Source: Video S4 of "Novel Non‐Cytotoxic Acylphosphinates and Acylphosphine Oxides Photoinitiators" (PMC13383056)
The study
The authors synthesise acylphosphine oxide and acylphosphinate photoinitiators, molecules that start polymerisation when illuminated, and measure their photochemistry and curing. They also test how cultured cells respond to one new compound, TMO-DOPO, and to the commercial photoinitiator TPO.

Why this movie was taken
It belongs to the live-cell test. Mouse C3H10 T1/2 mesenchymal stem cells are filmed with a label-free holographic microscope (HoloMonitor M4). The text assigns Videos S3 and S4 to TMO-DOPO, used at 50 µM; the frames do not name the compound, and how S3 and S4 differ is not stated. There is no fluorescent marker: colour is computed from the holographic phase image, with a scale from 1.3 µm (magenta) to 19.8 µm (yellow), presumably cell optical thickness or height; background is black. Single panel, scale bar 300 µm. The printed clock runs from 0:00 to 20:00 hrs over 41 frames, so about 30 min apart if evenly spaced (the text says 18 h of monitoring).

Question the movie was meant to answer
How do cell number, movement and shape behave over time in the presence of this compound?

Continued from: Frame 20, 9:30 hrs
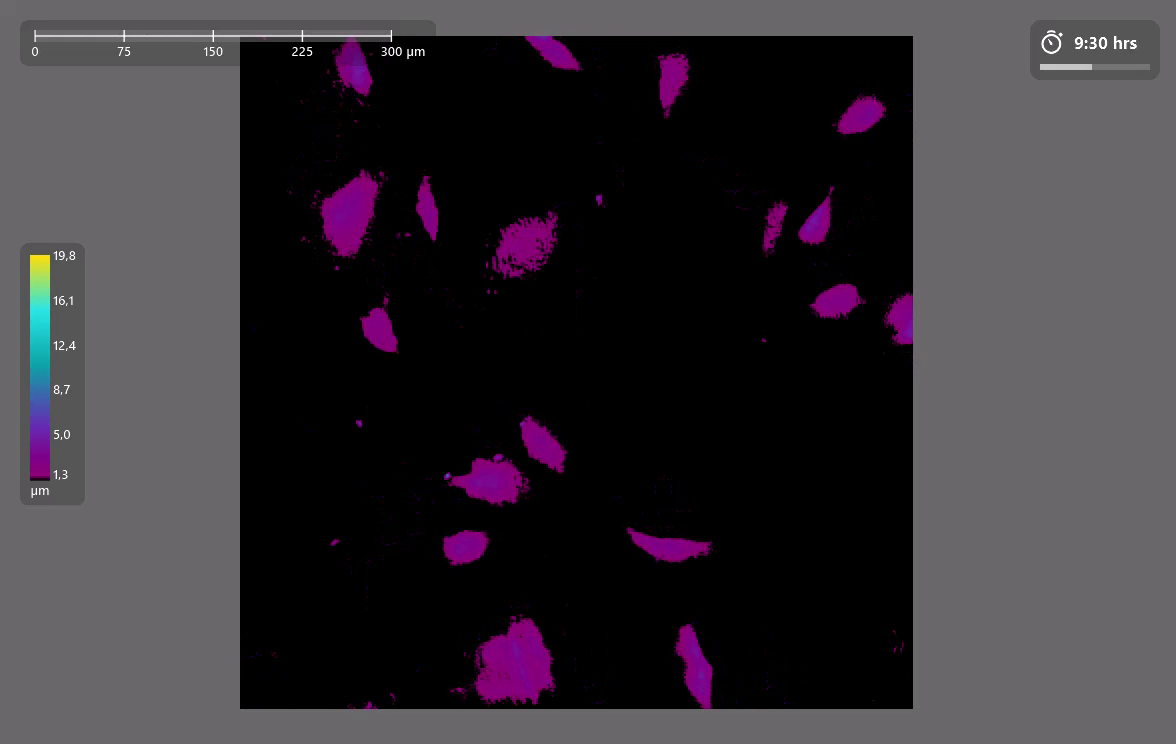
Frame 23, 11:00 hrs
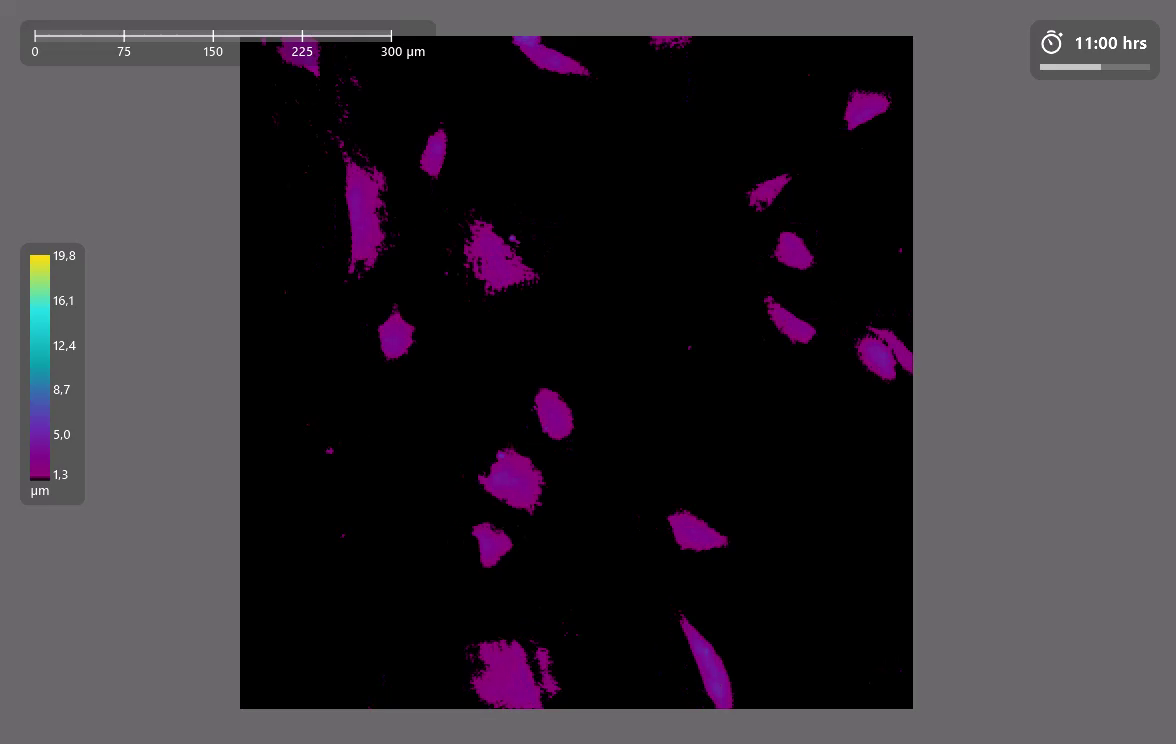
The edge cell that rounded at about 8:30 has probably produced two daughters, adding another likely division in the compound. The flattened body at the edge becomes two-lobed at 10:00 and then resolves into a thin process-bearing cell beside a slightly thicker oval, separated by a narrow gap at 11:00. An unrelated neighbour crawling in could look the same.

The three cells from the contact cluster disperse rather than shrink or fragment. The thinnest moves about 30 µm away, the teardrop withdraws its tail by 10:00 and travels a similar distance, and the third elongates while moving about 40 µm. Working adhesion turnover and contractility probably underlie this, so the suspected daughters appear viable.

Elsewhere a spindle advances nearly 50 µm, the large polygonal cell narrows into a tall band, and the crescent draws in its tail after 10:30. The largest cell's gap reopens, again fitting local thinning. No cell rounds or visibly dies; two merely reach the upper edge.

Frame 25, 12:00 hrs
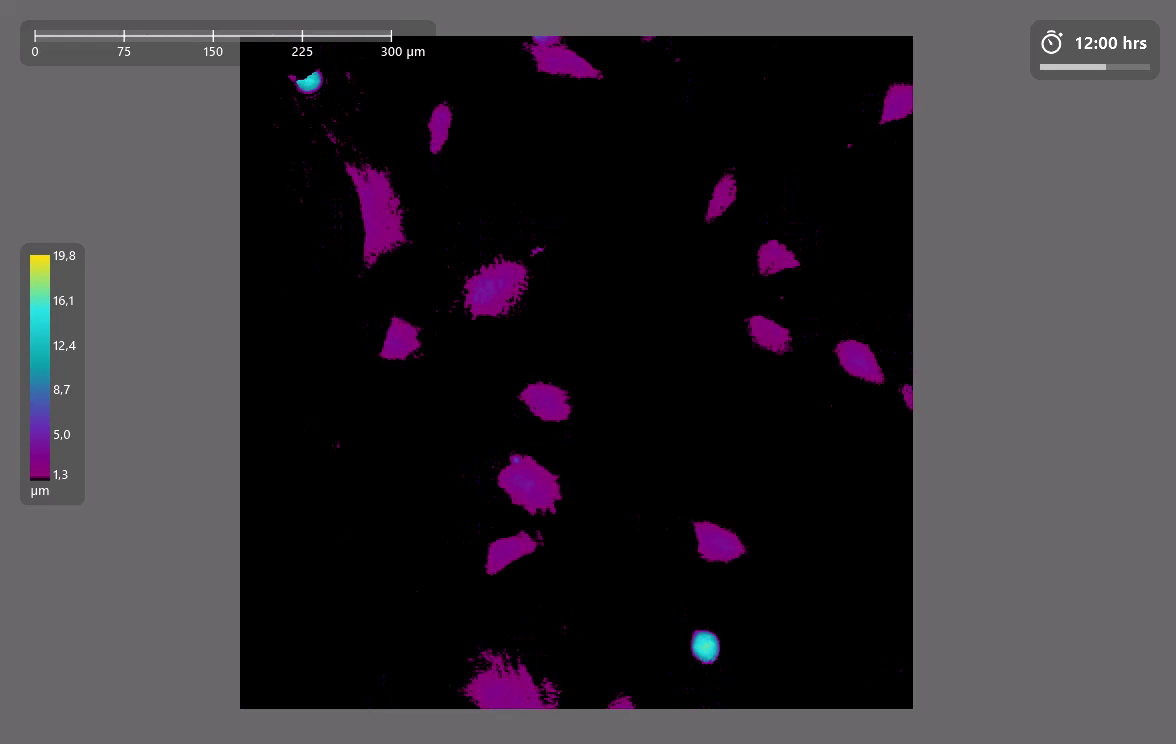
Two cells have rounded up almost together, probably to enter mitosis. The lower spindle, still thin at 11:00, shortens and broadens by 11:30, then becomes a compact, smooth body about 25 µm across and roughly 14-16 µm tall by 12:00. This is the first rounding seen entirely within the field. The flat cell at the upper edge draws in to a dome and rises to a similar height, leaving small specks around it that may be retraction fibres. Adhesion disassembly and rising cortical tension would explain this fast final step. The spindle's lack of blebs fits mitosis, but early death-related contraction remains possible until daughters appear. The upper cell's notched top may be a phase-reconstruction error rather than a cleft.

The other cells stay flat and motile. The upper-right spindle shortens, then re-elongates along a new axis about 40 µm away, while the triangular central cell becomes a fringed oval. The suspected sister pair separates as its thinner member leaves the field, so that loss is not death.

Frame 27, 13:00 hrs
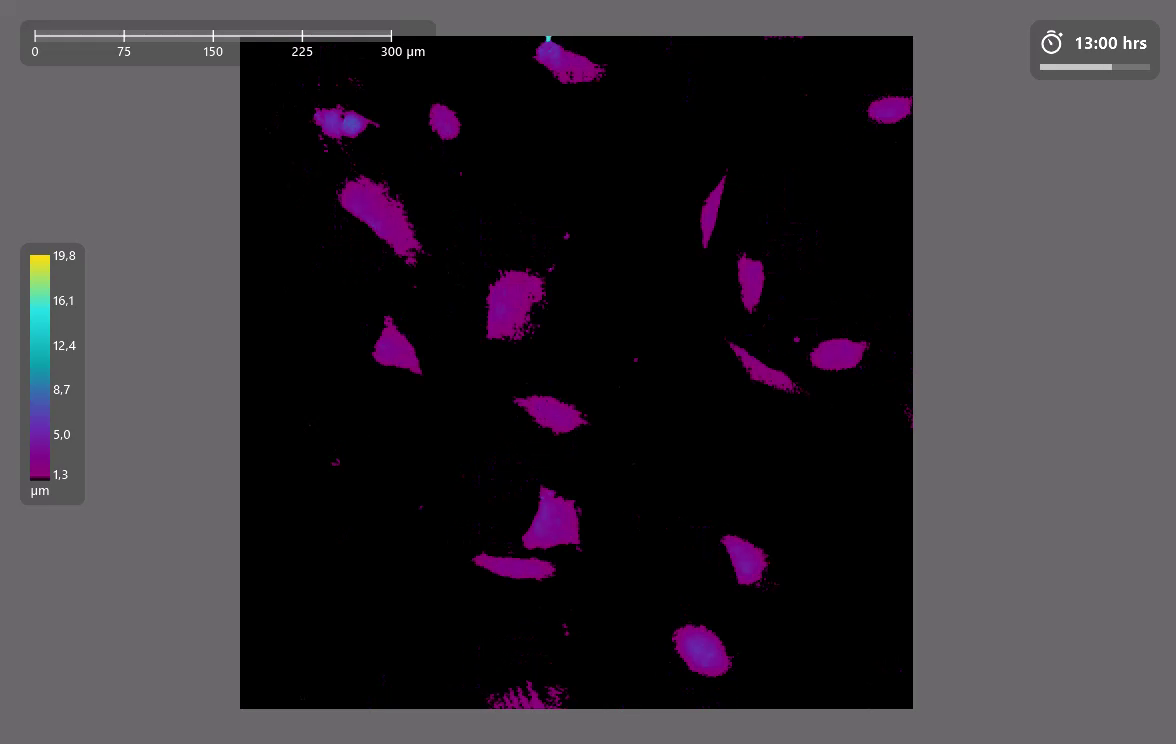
The two cells that rounded together have now pinched and flattened, but only one shows a clear division so far. By 12:30 the upper-edge cell is a dumbbell with lobes of roughly 11-15 µm, as expected when an actomyosin ring constricts during cytokinesis. By 13:00 its two touching bodies reach only about 6-9 µm and have thin fringes, so daughters are probably rebuilding adhesions.

The lower cell also becomes an elongated, unequally lobed body at 12:30, peaking near the top of the scale, which favours mitosis. It then spreads into one smooth oval about 50 µm long and 5 µm thick, with no visible cleft. The daughters may be closely overlapped, or cytokinesis may have failed and left a binucleate cell; the phase image cannot tell. Quick respreading argues against death.

Other cells stay motile: one oval stretches into a thin spindle by 12:30, and the lower pair closes to a narrow gap as its smaller cell elongates. The largest cell is mostly out of the field, not lost to death.

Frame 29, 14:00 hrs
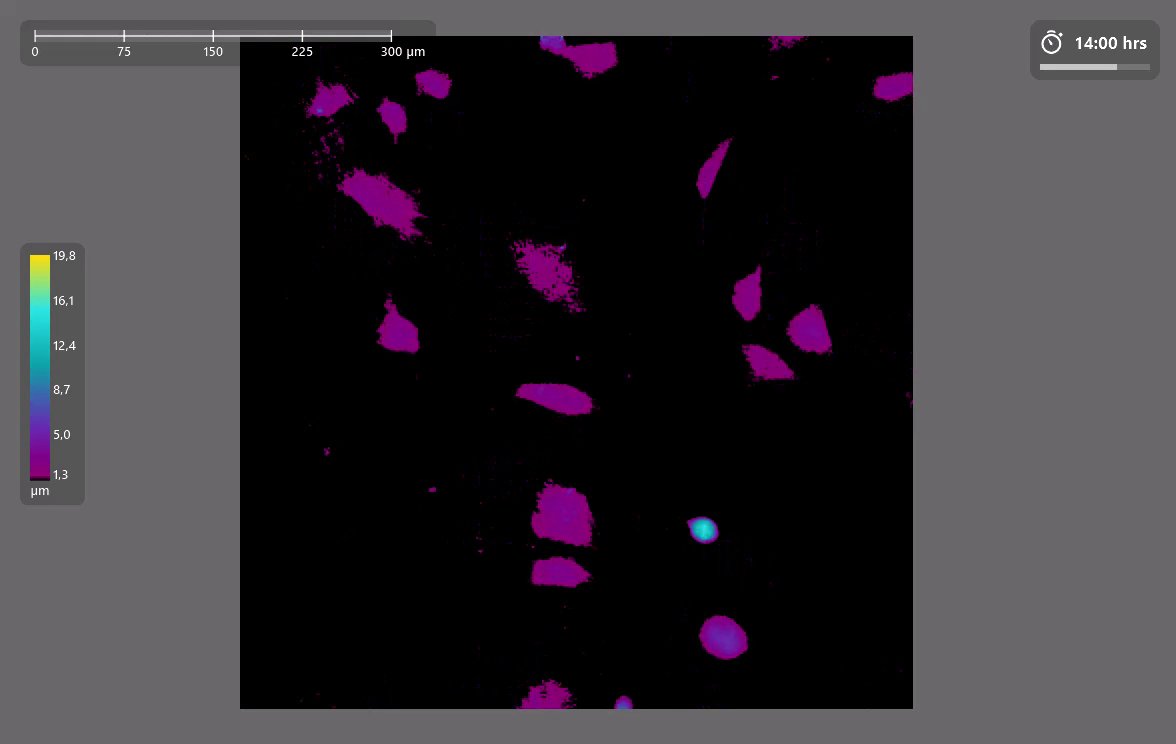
A flat, wedge-shaped cell near the lower oval has rounded up, probably to enter mitosis. It thickens only slightly at its core by 13:30, then collapses within half an hour into a smooth body about 25 µm across and 14-16 µm tall. The body ends about 40 µm away, beyond the wedge's former pointed end, and keeps a small tip facing that way, perhaps a last adhesion that pulled it along as the others let go and cortical tension rose. Without daughters, death-related contraction remains possible.

The upper-edge cell has now clearly divided: its two bodies part by 13:30, then flatten and sit about 50 µm apart, so adhesion and motility resume quickly. The undivided oval rounds out but releases no second cell, making hidden daughters less likely and failed cytokinesis more plausible, though unproven.

In the lower pair, the smaller cell travels about 40 µm, stretching a thin tail that is gone by 14:00, consistent with rear adhesions releasing. Three right-hand cells converge without touching. The central polygon becomes speckled, probably thinning toward the display limit rather than fragmenting.

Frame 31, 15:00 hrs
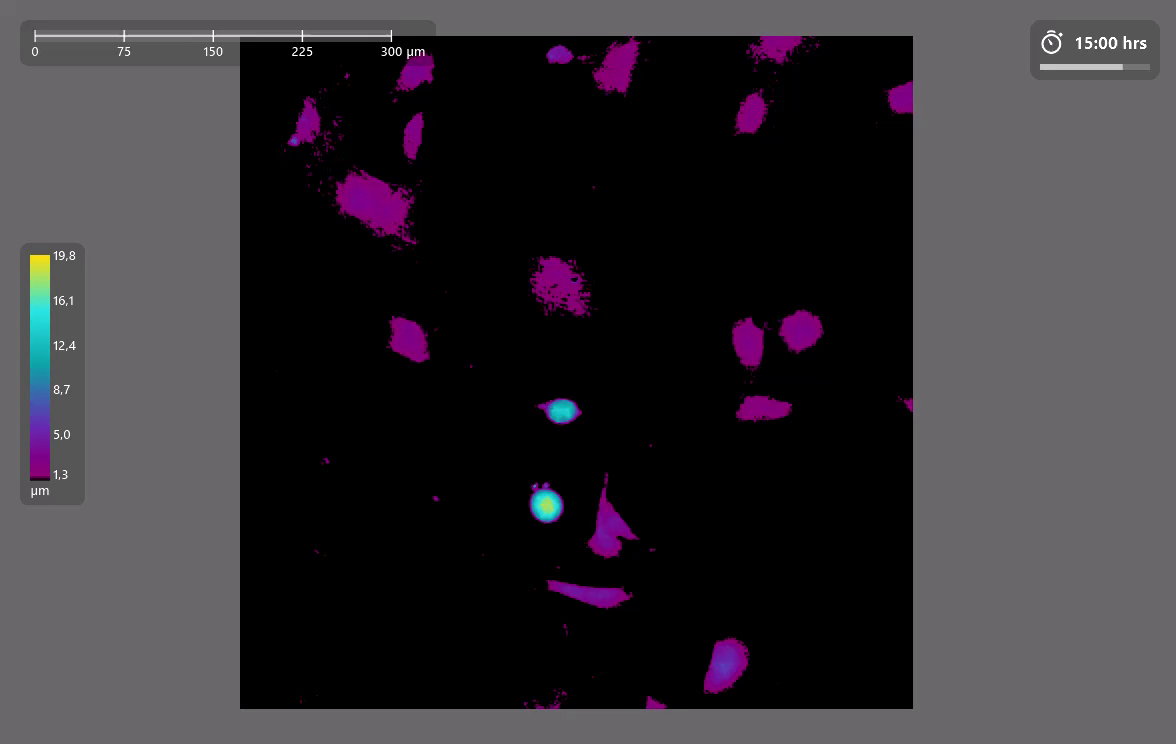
Two more flat cells have rounded, probably for mitosis, while the wedge-shaped cell that rounded by 14:00 appears to be dividing. By 14:30 that cell's centre has shifted about 65 µm toward the large polygon, now as an unequal doublet, one lobe still about 12-14 µm tall and the other already near 5-7 µm. The forked, flat body there at 15:00 is most simply its two daughters respreading while joined or overlapping, though no gap separates them.

The polygon probably becomes the body now about 30 µm across and 16-18 µm tall, whose small peripheral knobs could be retraction remnants or blebs. The cells lie close together, but this body holds the most material (thickness summed over area), as the polygon did, which supports the match. Above it, the elongated cell tapers, then contracts to about 12-14 µm while keeping pointed ends, perhaps last adhesions. Death-related contraction remains possible for both.

The undivided oval becomes bean-shaped but stays single. At upper right, a spindle stretches, then shortens after travelling about 65 µm, so migration continues.

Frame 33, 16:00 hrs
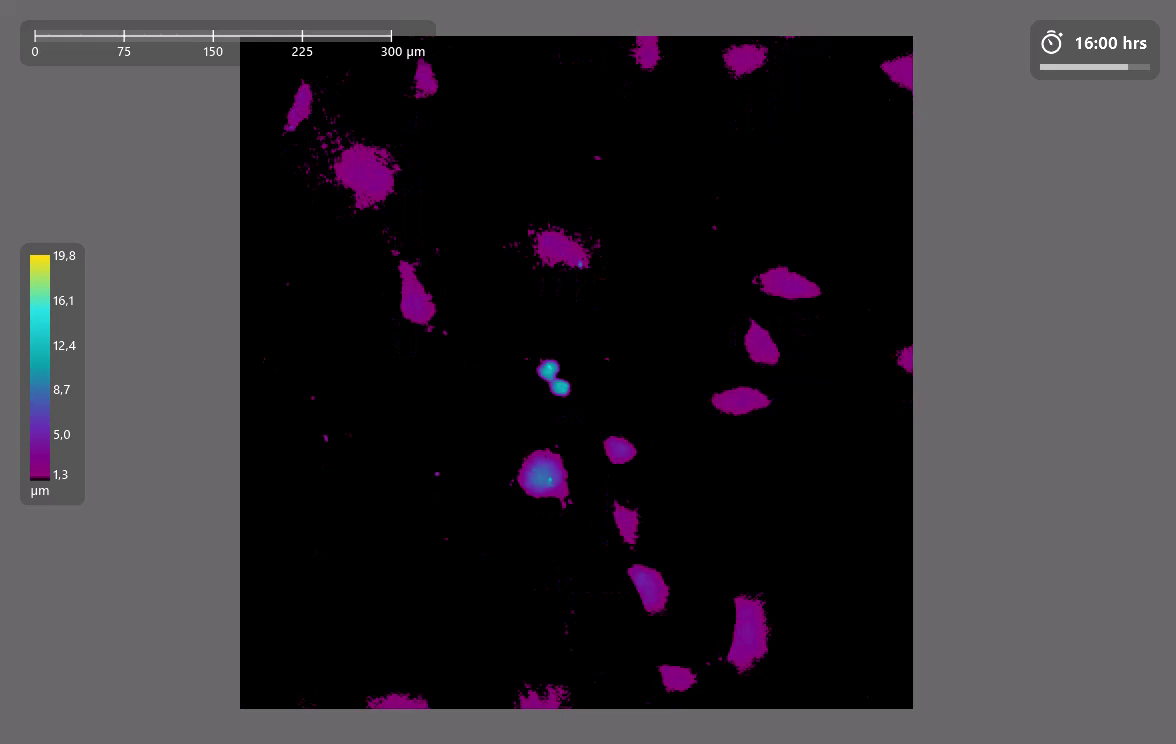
The cell that was still rounding at 15:00 now appears to be in cytokinesis: it loses its last pointed attachments, becomes a smooth sphere by 15:30, then a doublet of touching lobes about 10-14 µm tall, as a contractile ring would produce. The forked body separates into two flat cells by 15:30 that are roughly 60 µm apart at 16:00, so the wedge-shaped cell's division is now well supported.

The tallest cell behaves differently. Its smooth body breaks into several unequal lobes by 15:30, then spreads by 16:00 into one broad cell about 40-50 µm across and 8-9 µm thick, with a thin fringe. Respreading argues against death. Overlapping daughters, failed cytokinesis or mitotic exit after strong blebbing remain possible; this resembles the earlier oval, which is still single. Without a control or DNA label, neither case can be blamed on the compound.

Elsewhere cells keep crawling and reshaping; a common shift of about 20 µm after 15:30, probably stage movement, helps explain losses at the upper edge.

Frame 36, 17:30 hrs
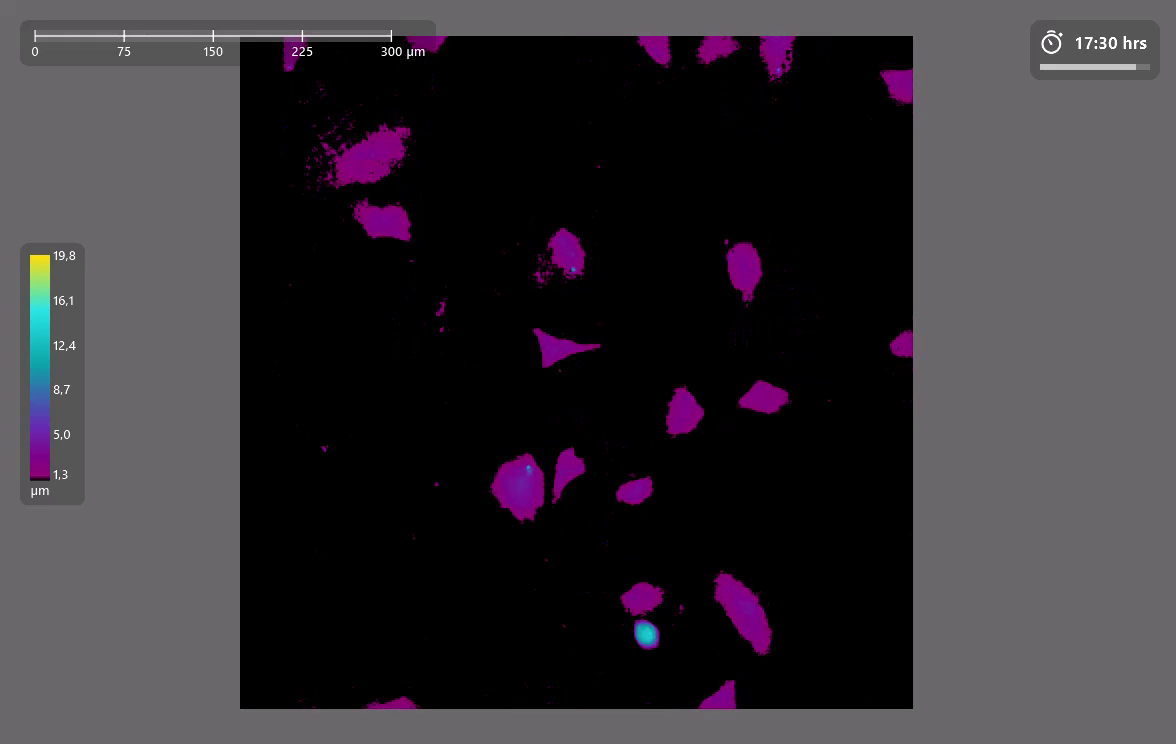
The doublet in cytokinesis at 16:00 has completed division: by 16:30 it is two separate, flat, pointed cells, so both daughters rebuild adhesions within half an hour. The upper daughter later pulls out a long process, while the lower crawls to the broad neighbour, touches it at 17:00 and parts again by 17:30. That contact is therefore not a division of the broad cell, which thins from 8-9 to about 5 µm and spreads while remaining single. This makes hidden daughters less likely and favours failed cytokinesis or mitotic exit without division, although its nuclei are unseen.

A new rounding occurs below: a flat, slightly thick cell becomes a smooth body about 20-25 µm across and 13-15 µm tall between 17:00 and 17:30, probably for mitosis. Early death-related contraction cannot yet be excluded.

Migration also continues. A cell on the left travels about 70 µm, mostly after 16:30, and stops close to the large speckled cell.

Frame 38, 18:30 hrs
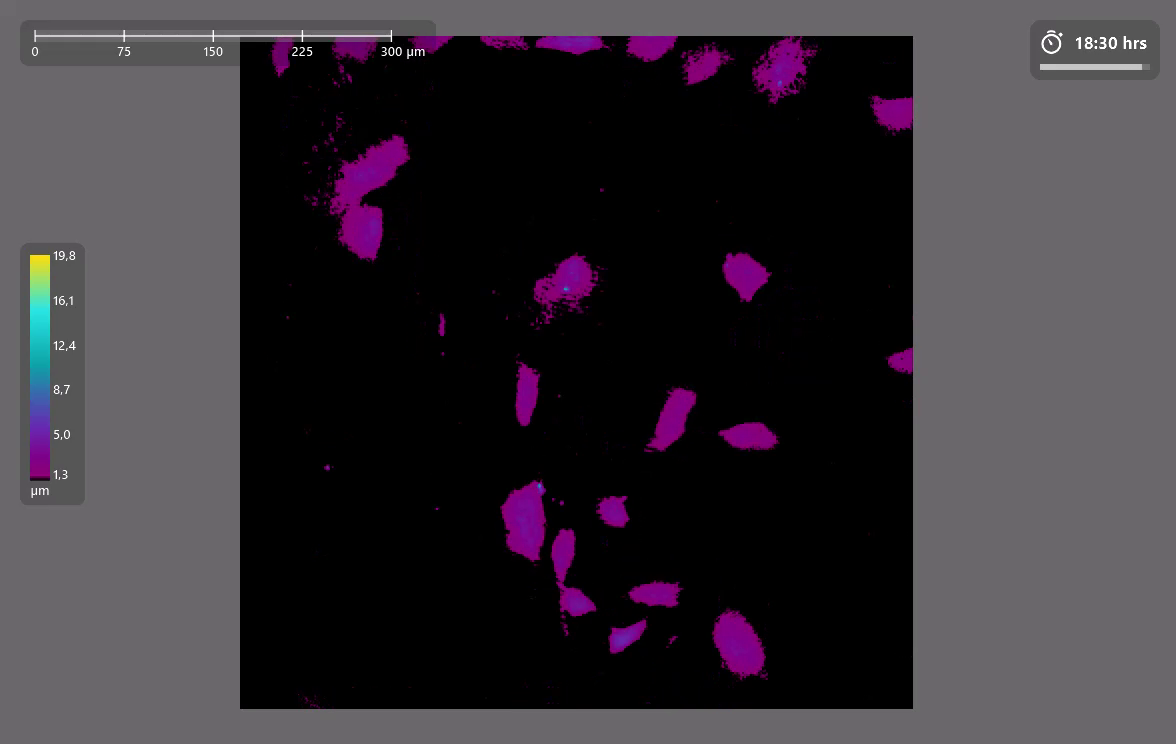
The cell that had just rounded completes division within the hour, so mitosis still works after more than 18 h with the compound. It is a doublet of touching lobes about 10-14 µm tall at 18:00, as expected late in cytokinesis, and by 18:30 two bodies near 4-5 µm lie about 50 µm apart. One stays near the division site, while the other has probably crawled about 40 µm and now meets a neighbouring cell's thin tail. This quick flattening argues against death.

The broad cell remains single and lengthens, giving further support to failed cytokinesis or mitotic exit without division; the earlier undivided oval, now a long flat cell near the lower edge, is also still single. The broad cell's smaller neighbour crawls about 45 µm past it. The earlier daughter with the long process draws it in by 18:00 and becomes a spindle by 18:30, moving about 35 µm over the whole hour, probably by contractile retraction and repolarisation. The two upper-left cells finally touch.

A common shift of about 25 µm, probably stage movement, brings cells in at the upper edge and removes others below, so neither change measures births or loss.

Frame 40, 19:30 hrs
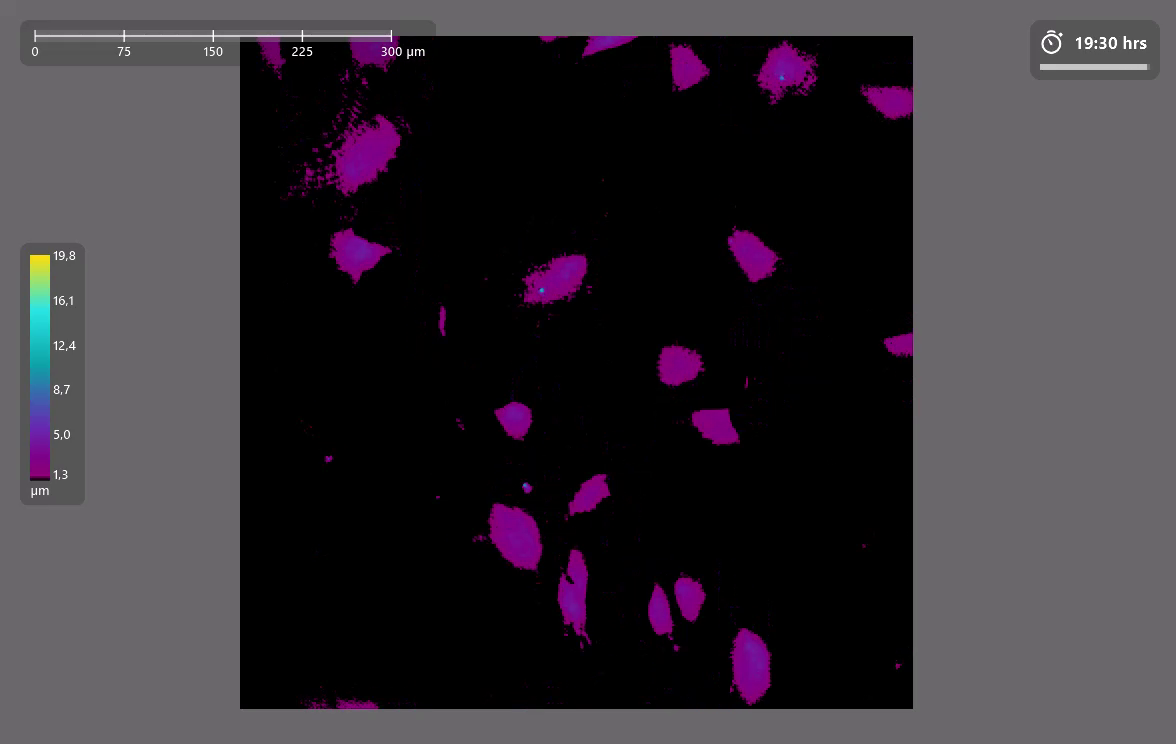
All visible cells stay flat and adherent through this hour, and none rounds up, so the system is remodelling and migrating rather than dividing. The upper-left pair parts by 19:00 and ends with a gap of about 30 µm, so their contact made no lasting adhesion.

The daughter that met its neighbour's tail turns alongside it by 19:00; by 19:30 the two form one notched body, most likely touching or overlapping cells rather than a new division. Its probable sister crawls about 35 µm to lie parallel to another cell, with a narrow gap, so both still look viable.

Further up, one elongated cell moves about 45 µm and becomes compact but thin, probably by rear retraction; a spindle shortens similarly after 19:00, with only a slight rise in thickness. The broad cell remains single and draws away from a small thick speck, perhaps a shed fragment or debris it had touched.

